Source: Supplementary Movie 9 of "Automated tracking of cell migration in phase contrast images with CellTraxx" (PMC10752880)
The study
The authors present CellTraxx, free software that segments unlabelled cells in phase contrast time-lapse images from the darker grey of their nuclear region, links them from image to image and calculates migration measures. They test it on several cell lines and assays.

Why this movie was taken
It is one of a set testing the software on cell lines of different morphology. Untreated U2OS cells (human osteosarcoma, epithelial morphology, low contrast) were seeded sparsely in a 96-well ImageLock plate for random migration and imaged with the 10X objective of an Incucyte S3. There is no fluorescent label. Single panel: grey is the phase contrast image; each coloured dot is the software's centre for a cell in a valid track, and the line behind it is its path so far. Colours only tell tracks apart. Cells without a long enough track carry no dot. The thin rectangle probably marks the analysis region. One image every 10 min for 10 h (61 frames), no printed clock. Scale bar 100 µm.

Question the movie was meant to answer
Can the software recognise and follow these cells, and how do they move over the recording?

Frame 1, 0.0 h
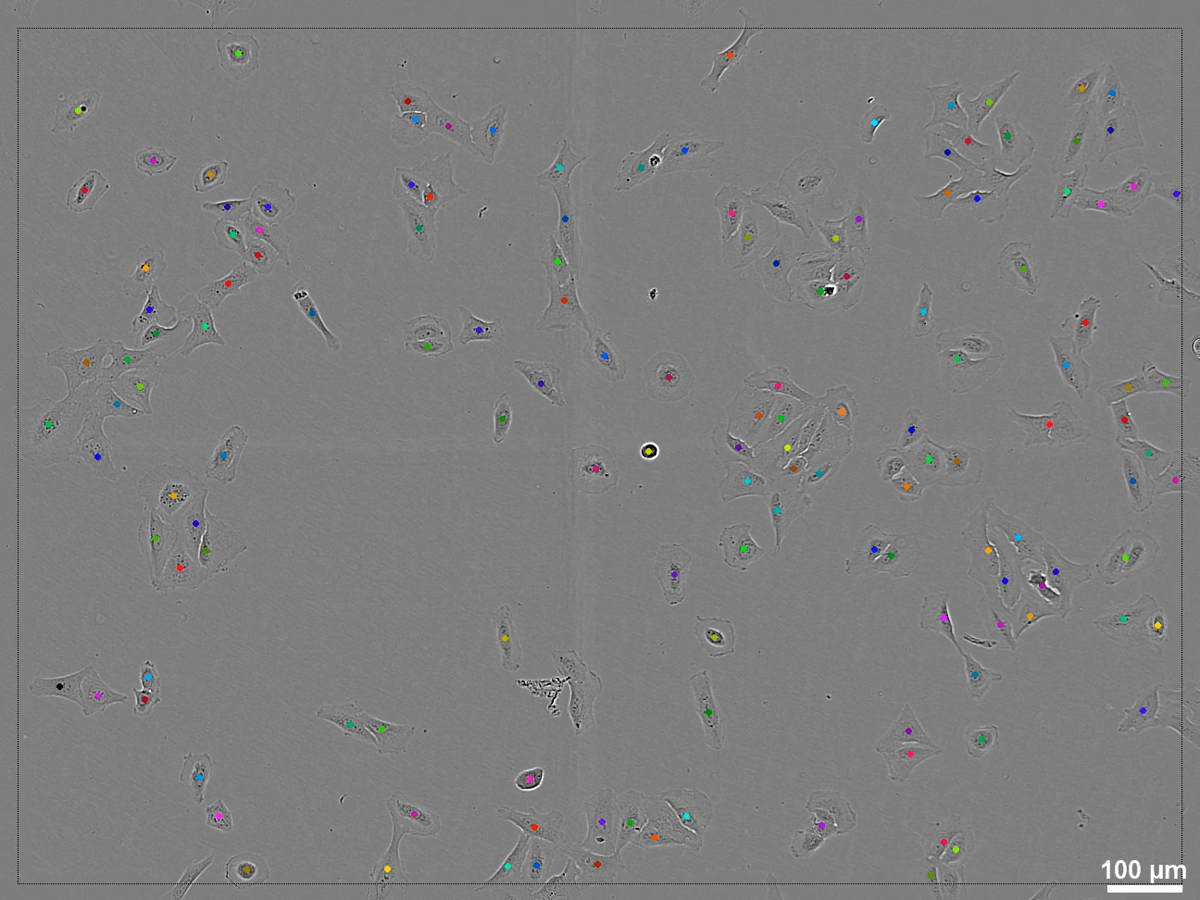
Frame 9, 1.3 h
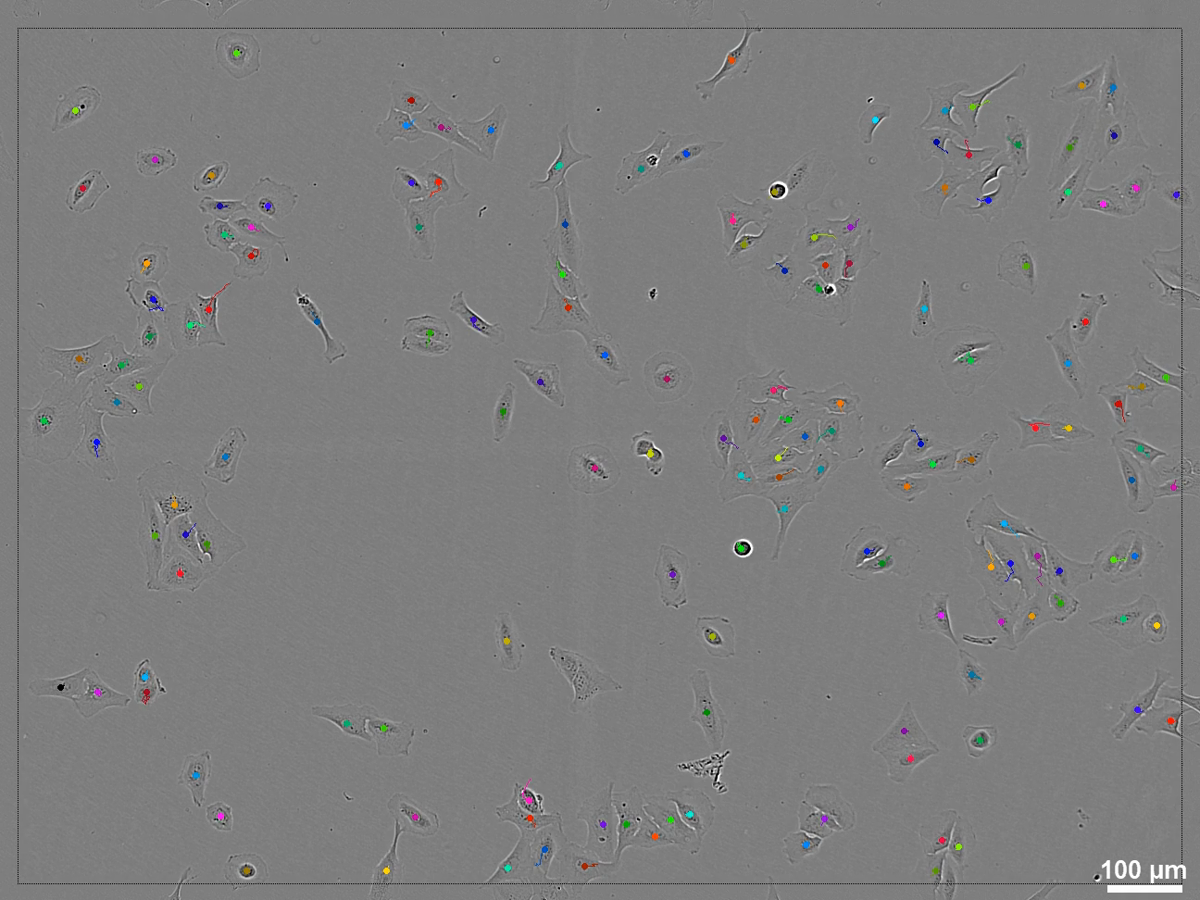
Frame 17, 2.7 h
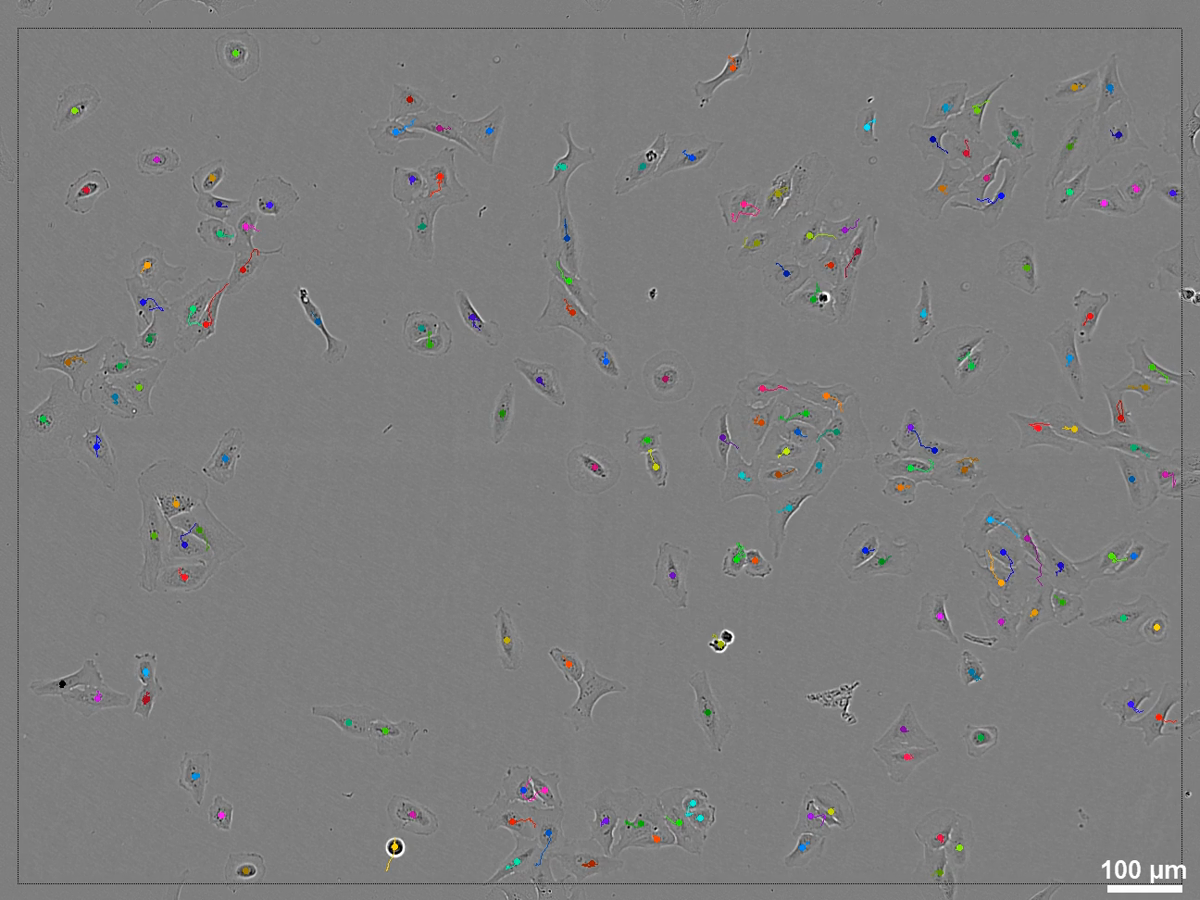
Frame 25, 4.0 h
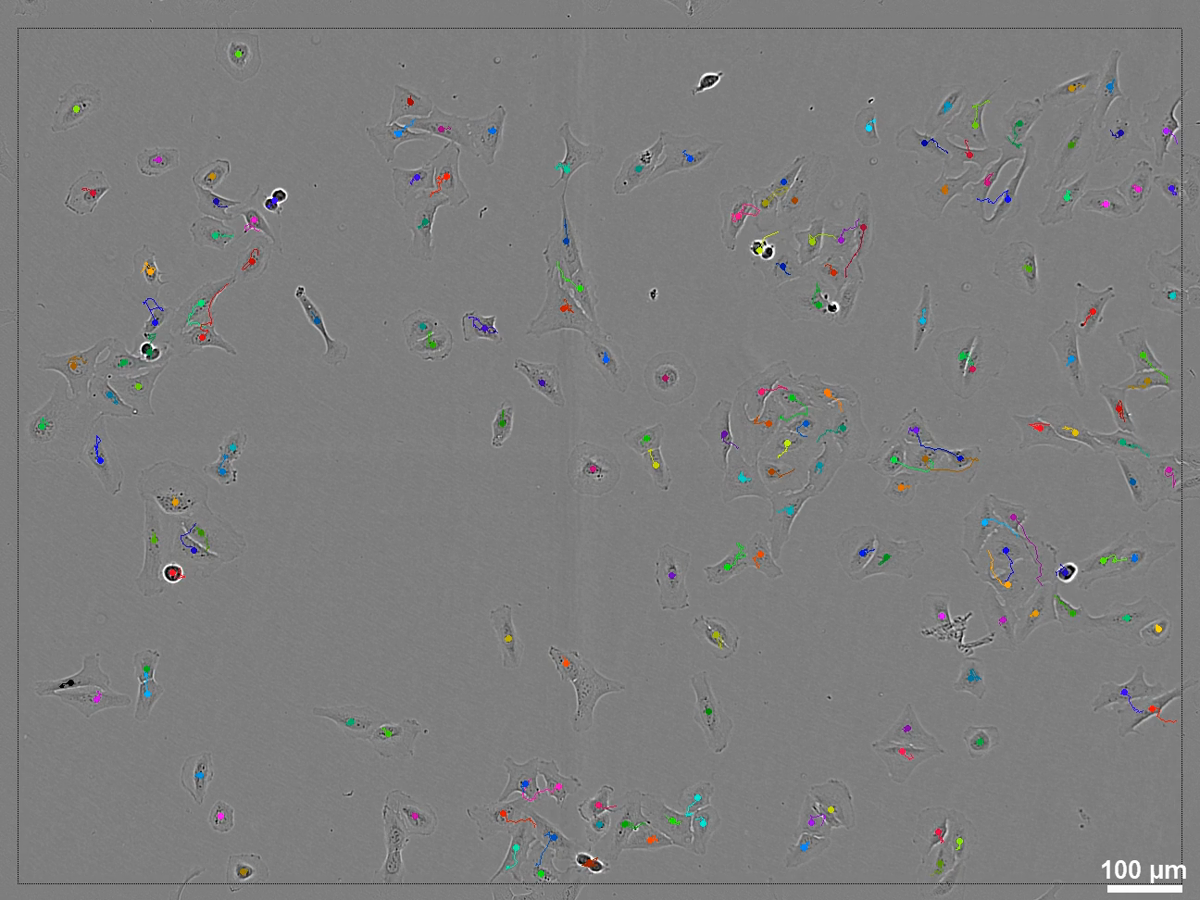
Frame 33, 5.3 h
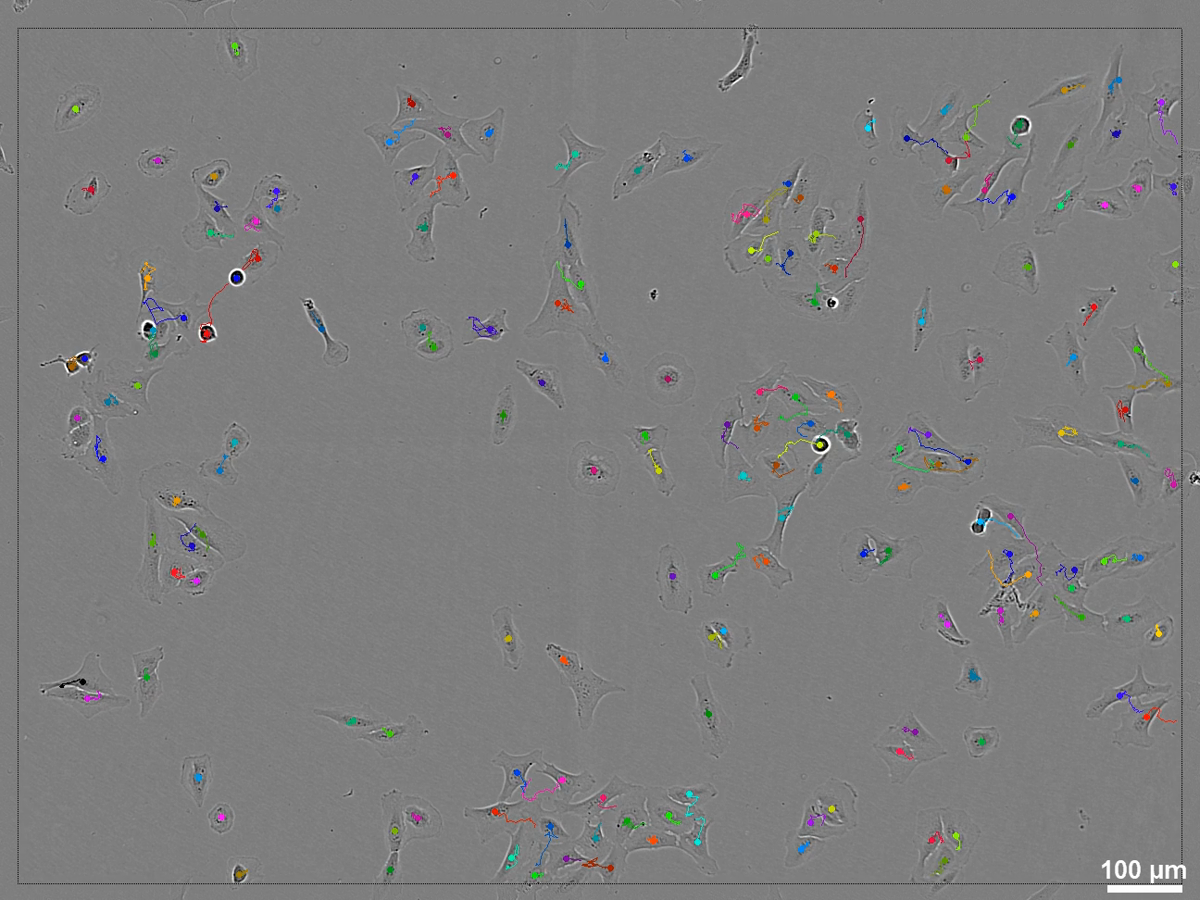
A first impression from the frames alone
An isolated pair turns steadily through roughly half a turn over about 8 h without travelling. The bright boundary between the two nuclear regions is near horizontal at 0.0-0.8 h, oblique by 2.2 h, near upright by about 3.7 h, tilted the other way at 5.3-7.3 h and near horizontal again at 8.2 h. This reads as sustained turning in one sense (counter-clockwise in the image), about 20 degrees per hour by eye, with the pair staying in place. Persistent rotation of doublets is known for other cells confined on adhesive islands; here the plastic is unpatterned. A displacement measure would score these cells as immobile, so the notes' 'barely moving' class may hide organised motion. Alternatively, two nuclei rotate inside one cytoplasm, or the ridge is remodelled without cell rotation.

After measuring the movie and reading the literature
Two touching cancer cells slowly swap places
Two touching human bone-cancer cells on an ordinary culture dish slid around each other through almost half a turn in eight hours while their joint outline stayed still, a slow example of a rotation of cell pairs already described for other cancer cells.

What speaks against a general claim comes first. Of 11 isolated U2OS pairs (ten from tracks, a check, plus this one, which the software's dots miss), two turn more than 150 degrees. Across 87 U2OS pairs, turning is correlated over one hour but not two. Steady turning is therefore an exception here, and this pair was chosen by eye. No label exists, so the contact is inferred from a bright line.

For this one pair the first reader was right. The line between the two nuclear regions turns counter-clockwise by 160 degrees between frames 4 and 51, at 20 degrees per hour, nearly straight in time (R2 0.985). The cell bodies turn as well: with bright pixels masked, the inner texture moves in the same sense in 36 of 42 non-zero steps. Its total is less certain, +110, +114 or +54 degrees depending on the time step. By eye, one nucleus slides down while the other slides up. The outer rim does not follow. It stays within 16 degrees of its bearing at frame 9 while the line turns 142. The cells are changing places inside a still outline and not spinning as a disc. The pair moves at most 17 um and the image does not drift.

The reader left open a single cell with two nuclei. At frames 52-54 one partner rounds up and divides while the other stays flat, so these are almost certainly two cells.

A second isolated U2OS pair turns clockwise by about 158 degrees, mostly after five hours. Elsewhere, rotation was confirmed by eye in two of five movies, both PC-3: one pair makes over two turns in under seven hours, another traces rings, and an HGF-stimulated pair circles. High scores in HeLa and HT1080 did not hold up in the one pair each that was viewed.

The source paper says nothing of rotation in the passages searched or the supplementary figures and legends, though Figure 4e prints the rings of a PC-3 doublet without remark. The behaviour is established: MDA-MB-231 doublets on two-dimensional culture almost invariably rotate by swapping positions, about seven turns in 900 minutes (PMC8491951), and unconfined T84 clusters rotate too (PMC9943890).

Verdict: real and correctly read, a slow example of a known behaviour in another cell line. What remains new is small: the slow rate and the fixed rim, the latter measured in one pair. Cause and mechanism are untested.

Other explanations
1. One binucleate cell with rotating nuclei: about 4%. For: smooth, fixed common outline. Against: one half rounds and divides alone, leaving a flat nucleated cell. A label would settle it; none exists. 2. Ridge remodelling without cell rotation: about 3%. For: the ridge bends and branches at frames 1-4 and 29-33, and texture rotation is smaller than ridge rotation. Against: masked texture turns forward in 36 of 42 non-zero steps; nuclei move oppositely. 3. Drift or plate rotation: below 1%. Zero drift; rim fixed; pair C turns the other way. 4. Chance run of a random walk in angle: compatible with real place-changing but would make the steadiness unremarkable; about 30%, because this pair was picked by eye and U2OS pairs as a group show no 2-h persistence. Against: 47 steps with 7 reversals.

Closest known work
Nearest: PMC8491951 (passages opened): MDA-MB-231 doublets in low-density two-dimensional culture almost invariably rotate, about 7 turns in 900 min with occasional reversals, as continuous position swapping rather than rigid rotation, reproduced by a cellular Potts model. Same: two cancer cells, in place, swapping, not rigid. Differs: other line; U2OS is about 8 times slower, makes half a turn, and 2 of 11 pairs rather than nearly all. PMC9943890 (passages opened): unconfined T84 colonies rotate on culture plates, both senses equally; clusters, not pairs. PMC10259515 (abstract opening only): zebrafish sibling hair cells swap by up to 180 deg; in vivo, a formal likeness. One search for U2OS pair rotation found none. Left as new: the cell line, the slow rate, and a measured fixed outer rim in one pair.

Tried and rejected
First took the pair at (425,340) for the target; it hardly turns. Outline by texture mask failed and was replaced by a rim trace with a positive control. Ridge fits on pairs B and D were unreliable and are not used. PCA failed on pair C, so its dots were used. The first multi-movie survey returned nothing and was rerun. The survey missed pair A, since its dots are lost or swapped, so its counts may be low. High survey scores in HeLa and HT1080 proved not to be doublet rotation in the one pair each viewed, so a large net angle alone is not counted as rotation.

